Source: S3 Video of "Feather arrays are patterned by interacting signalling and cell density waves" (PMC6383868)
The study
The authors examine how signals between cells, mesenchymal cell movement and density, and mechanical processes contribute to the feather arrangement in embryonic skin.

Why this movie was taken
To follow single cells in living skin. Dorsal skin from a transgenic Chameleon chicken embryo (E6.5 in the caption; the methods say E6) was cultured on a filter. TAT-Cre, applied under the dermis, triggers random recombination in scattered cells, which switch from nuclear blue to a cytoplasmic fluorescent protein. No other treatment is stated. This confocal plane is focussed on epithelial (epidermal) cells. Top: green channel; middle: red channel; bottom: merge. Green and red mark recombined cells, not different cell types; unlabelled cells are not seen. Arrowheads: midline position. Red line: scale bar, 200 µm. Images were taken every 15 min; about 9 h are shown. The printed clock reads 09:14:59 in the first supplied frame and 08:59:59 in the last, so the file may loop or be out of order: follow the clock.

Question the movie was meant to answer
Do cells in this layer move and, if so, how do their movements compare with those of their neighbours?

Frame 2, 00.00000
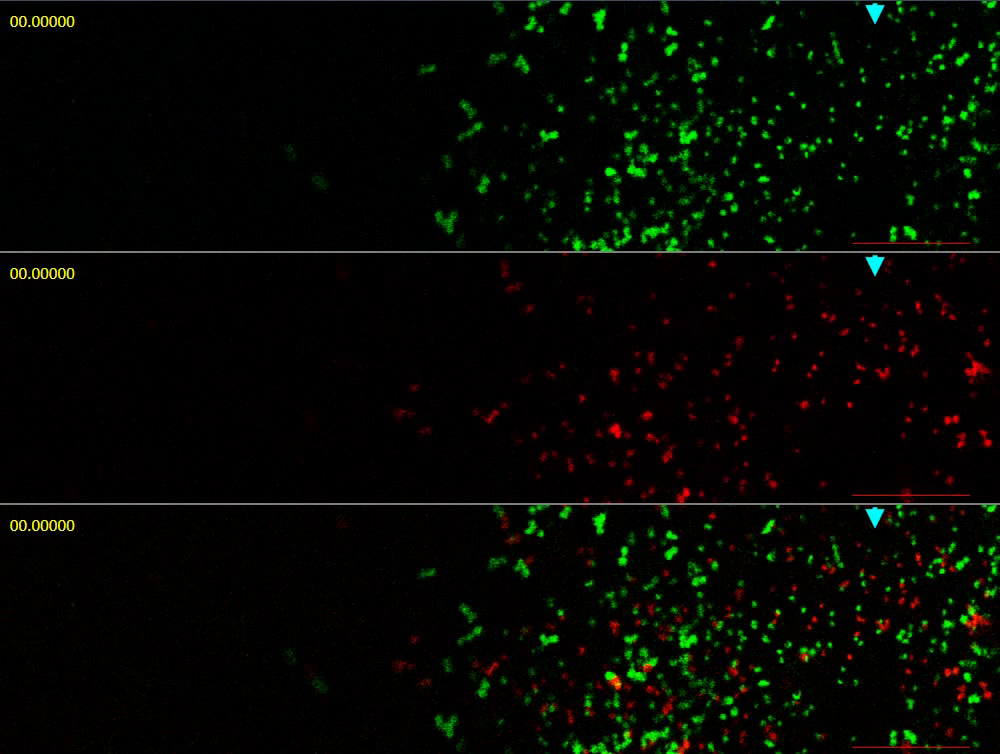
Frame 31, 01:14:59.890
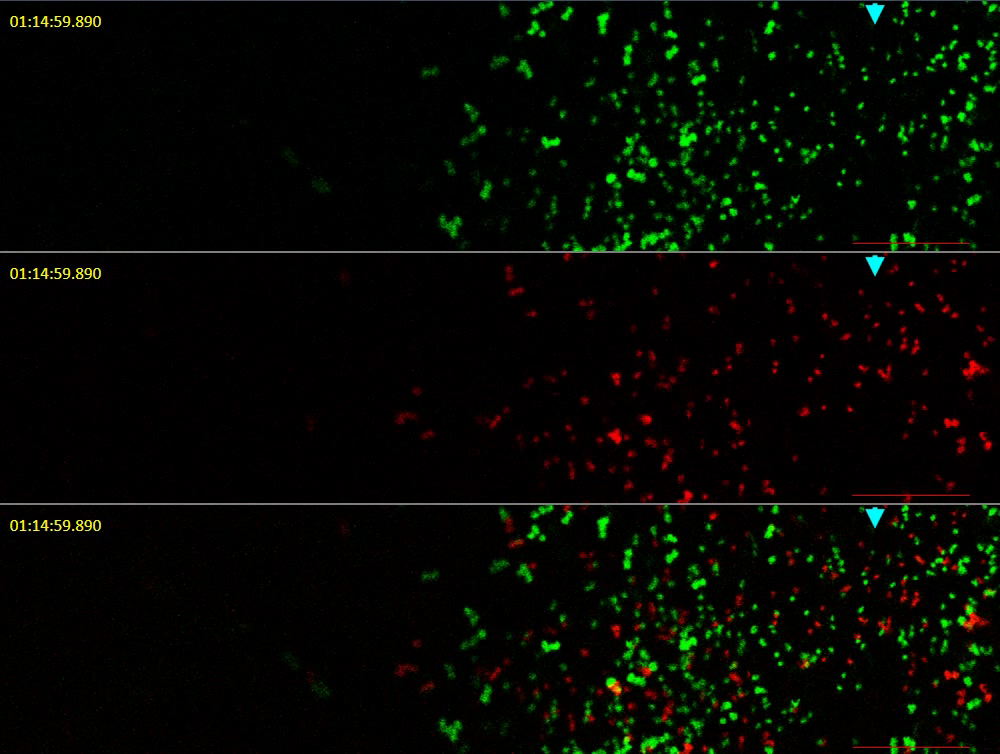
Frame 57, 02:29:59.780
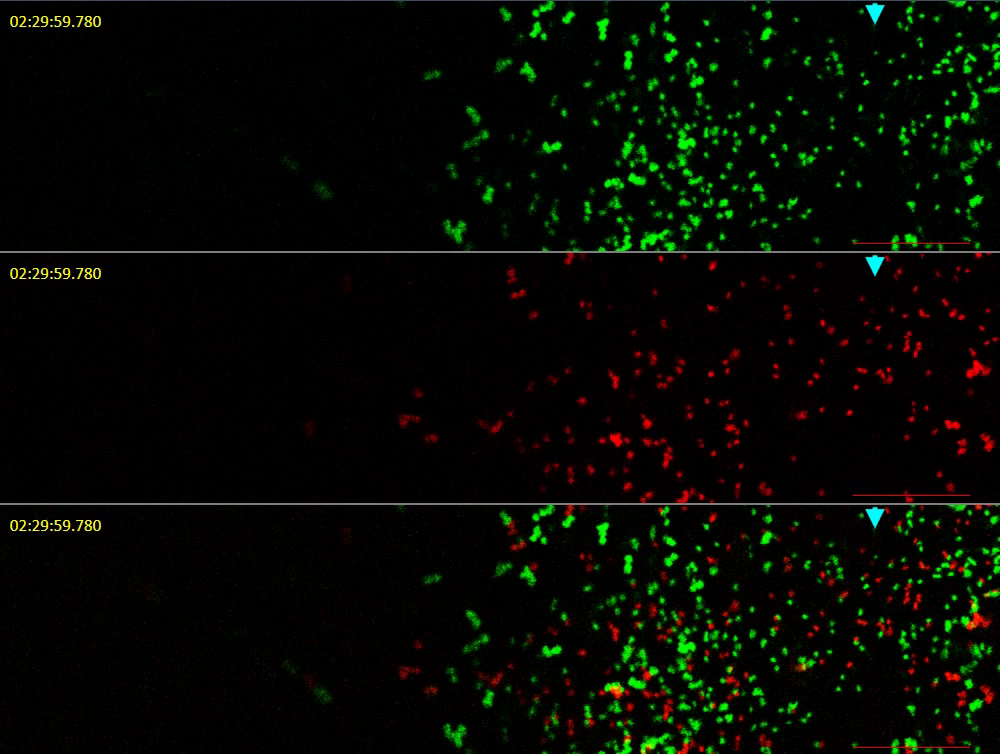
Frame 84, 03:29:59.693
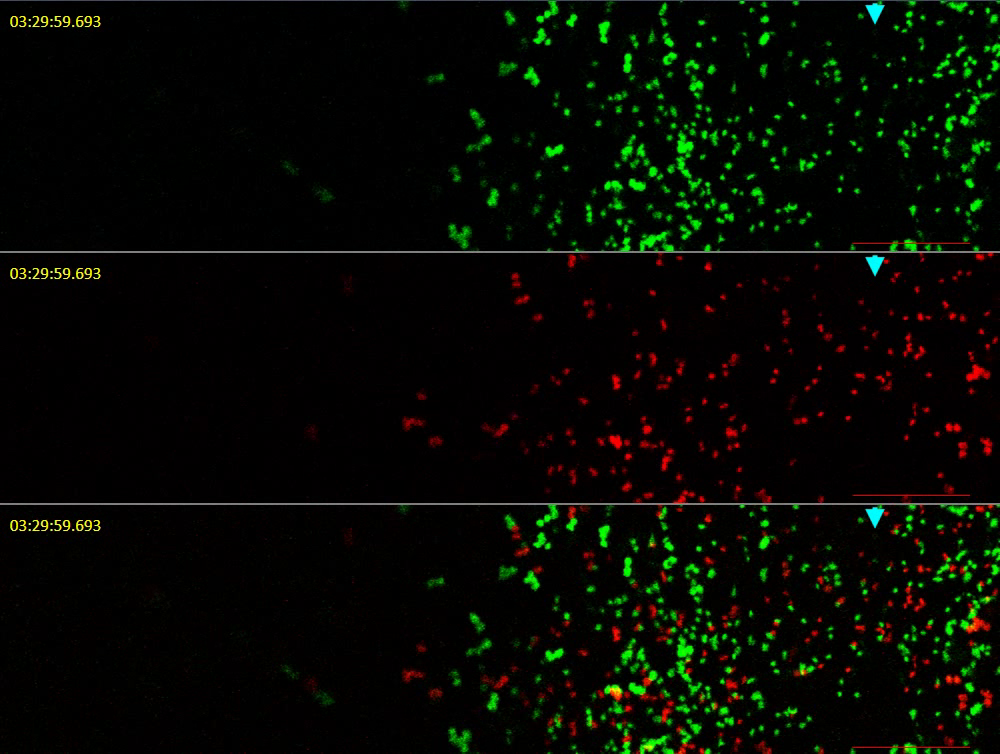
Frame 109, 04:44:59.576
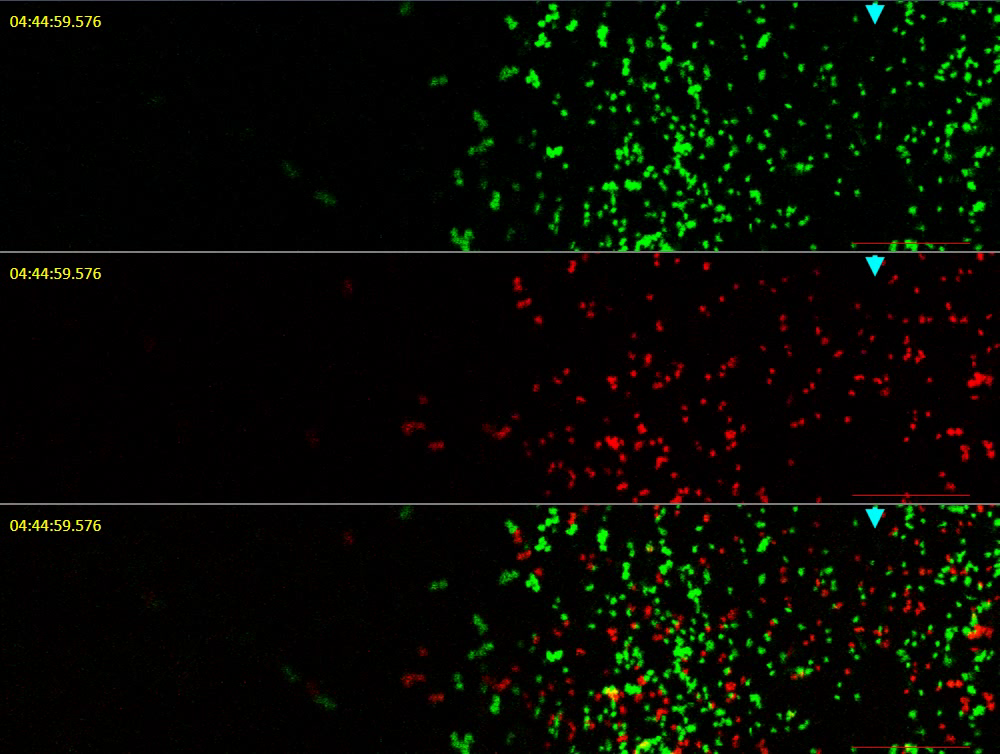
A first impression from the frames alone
Epidermal sheet shortens in a flank band and stretches on both sides of it. Seen: outer-flank cells move toward the midline while cells from the mid-flank inward move away from it. The flank shortens by about 10-15%, cells on either side of the midline separate by about 30-40 µm, and far-flank cells lag behind the outer flank. Rigid drift cannot produce opposed motion. Inference: dermis contracting or condensing under the band could drag the epidermis from both sides, or the epidermis could contract itself. The background asks only whether cells move individually, so a patterned tissue strain is additional. One explant, and no dermal signal in this plane.

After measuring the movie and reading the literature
Chick skin surface sheet shortens beside the midline
In one cultured piece of chick embryo skin, the surface cell sheet shortened by about a quarter in a band roughly half a millimetre from the back midline and stretched across the midline over nine hours, and the layer below showed a weaker version of the same pattern.

The surface sheet of embryonic chick skin moves as one tissue, yet it does not move rigidly. In this explant, cells on the outer flank come inward while those between the mid-flank and the midline move outward: 126 of 126 full-length tracks lying 60-450 µm left of the midline go away from it. Between these opposed flows the sheet shortens locally by 23-30% in nine hours, around 480-560 µm from the midline, and it lengthens by about 22% across the midline. The band value is the same in both halves of the field; the midline value is not (0.29 and 0.14). Stretching on the flank side of the band, which the first reader also claimed, is not shown: only eight tracks lie there.

A check changed my own reading. The point where velocity changes sign moves outward, and I first took this for a travelling band. That point shifts with drift of the whole field. The place of fastest shortening does not, and it stays near 540, 540 and 480 µm from 2.25 h on. Travel is therefore withdrawn.

Does the dermis do the same? The dermal movie, perhaps of the same explant, shows a weaker strain in the same zones: -6.6% against -16.6%, and +8.0% against +11.4% at the midline, by the same method. Its timing differs, mostly early. An earlier contrast with closer zones was not significant. An independent chimera shows converging tissue at about this distance at 23-27 h of imaging, in the green channel, and somewhat later in grafted mesenchyme, but there the front does travel. A third movie shows no outward flow near the midline in its first 34 h.

The likeliest account, an inference at about even odds, is a convergence shared by both layers during tract and row formation. Relaxation of the explant on its filter is a serious rival, because midline stretch is fastest at the start. A fixed dense dermal band at this distance is another. Nothing here tests which layer pulls, so dermal dragging and epidermal contraction both remain open.

The paper describes epidermal movement only as coherent. It plots a direction split in superficial layers in S12A and converging flows in S10C, but reports no epidermal strain. Its statement of movement toward the midline does not fit this epidermis near the midline, for reasons I could not settle. The papers opened gave no such strain map in the passages read. The strain is real in one explant; its generality and cause are untested.

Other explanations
(a) Relaxation or edge effects of an explant on a filter, about 20%. For: midline stretch is fastest at the start and decays; the S4 convergence is early; the band does not travel. Against: the strain is localised and similar in top and bottom halves. No filter marks, so not excluded.
(b) Contraction or compaction under the fixed lateral dense bands, about 15%. For: S1 has dense bands at about ±560 µm and the S3 peak stays near 540 µm. Against: S1 velocity shows no convergence focused at 560 µm, and it is another explant and stage.
(c) Epidermis contracts by itself, about 10%. For: larger strain than S4. Not tested.
(d) Projection (tilt, bending, wrinkling), about 5%. A 30% shortening by rigid tilt needs about a 45° slope, lifting the sheet on the order of 100 µm; the paper's layers are about 12 µm apart. Fine wrinkling within one slice is not excluded.
(e) Stage drift or loop error: excluded for the strain, since motion is opposed within one field and time points were ordered by clock.

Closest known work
PMC6383868 (source, opened): coherent epidermal movement, a direction split in S12A, and converging flow in skin and mesenchyme in S10C/Fig 4E. What is left as new is the measured strain of the epidermal sheet: a shortening band and a stretching midline.
PMC10553821 (opened, passages): Chameleon keratinocyte clones elongate dorsolaterally over 4 days, same direction as the midline stretch; no live strain map in the passages read.
PMC13226717 (opened, passages): cellular flows and mechanics in bud and follicle formation; no tract-wide epidermal strain in the passages read.
PMC9584522 (opened, passages): epidermal cells slightly elongated along the body axis; live imaging of dermis.
PMC6791559: seen only in search results, not opened.

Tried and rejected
Outward travel of the S3 band: rejected by the drift-independent test; sign change relative to midline velocity was unstable between windows (596, undefined, 539, 680 µm).
Single-cell tracks in S4: too short (5 and 3 full tracks); image correlation used instead, with one duplicate time point. An earlier S4 contrast with closer zones was not significant (9.7 µm [-7.4,26.6]); the later one with zones matched to the S3 extremes was (22.5 µm [14.2,31.1]). The zones were chosen after seeing S3.
Whether S3 and S4 are one explant: undecided. No image match; vertical step correlation 0.58 in one zone, about 0.1 in another, and horizontal correlation negative or near zero.
S3 correlation beyond about 770 µm is noise. The 275 tracks of a check include some clock-label spots, outside every fitted window.

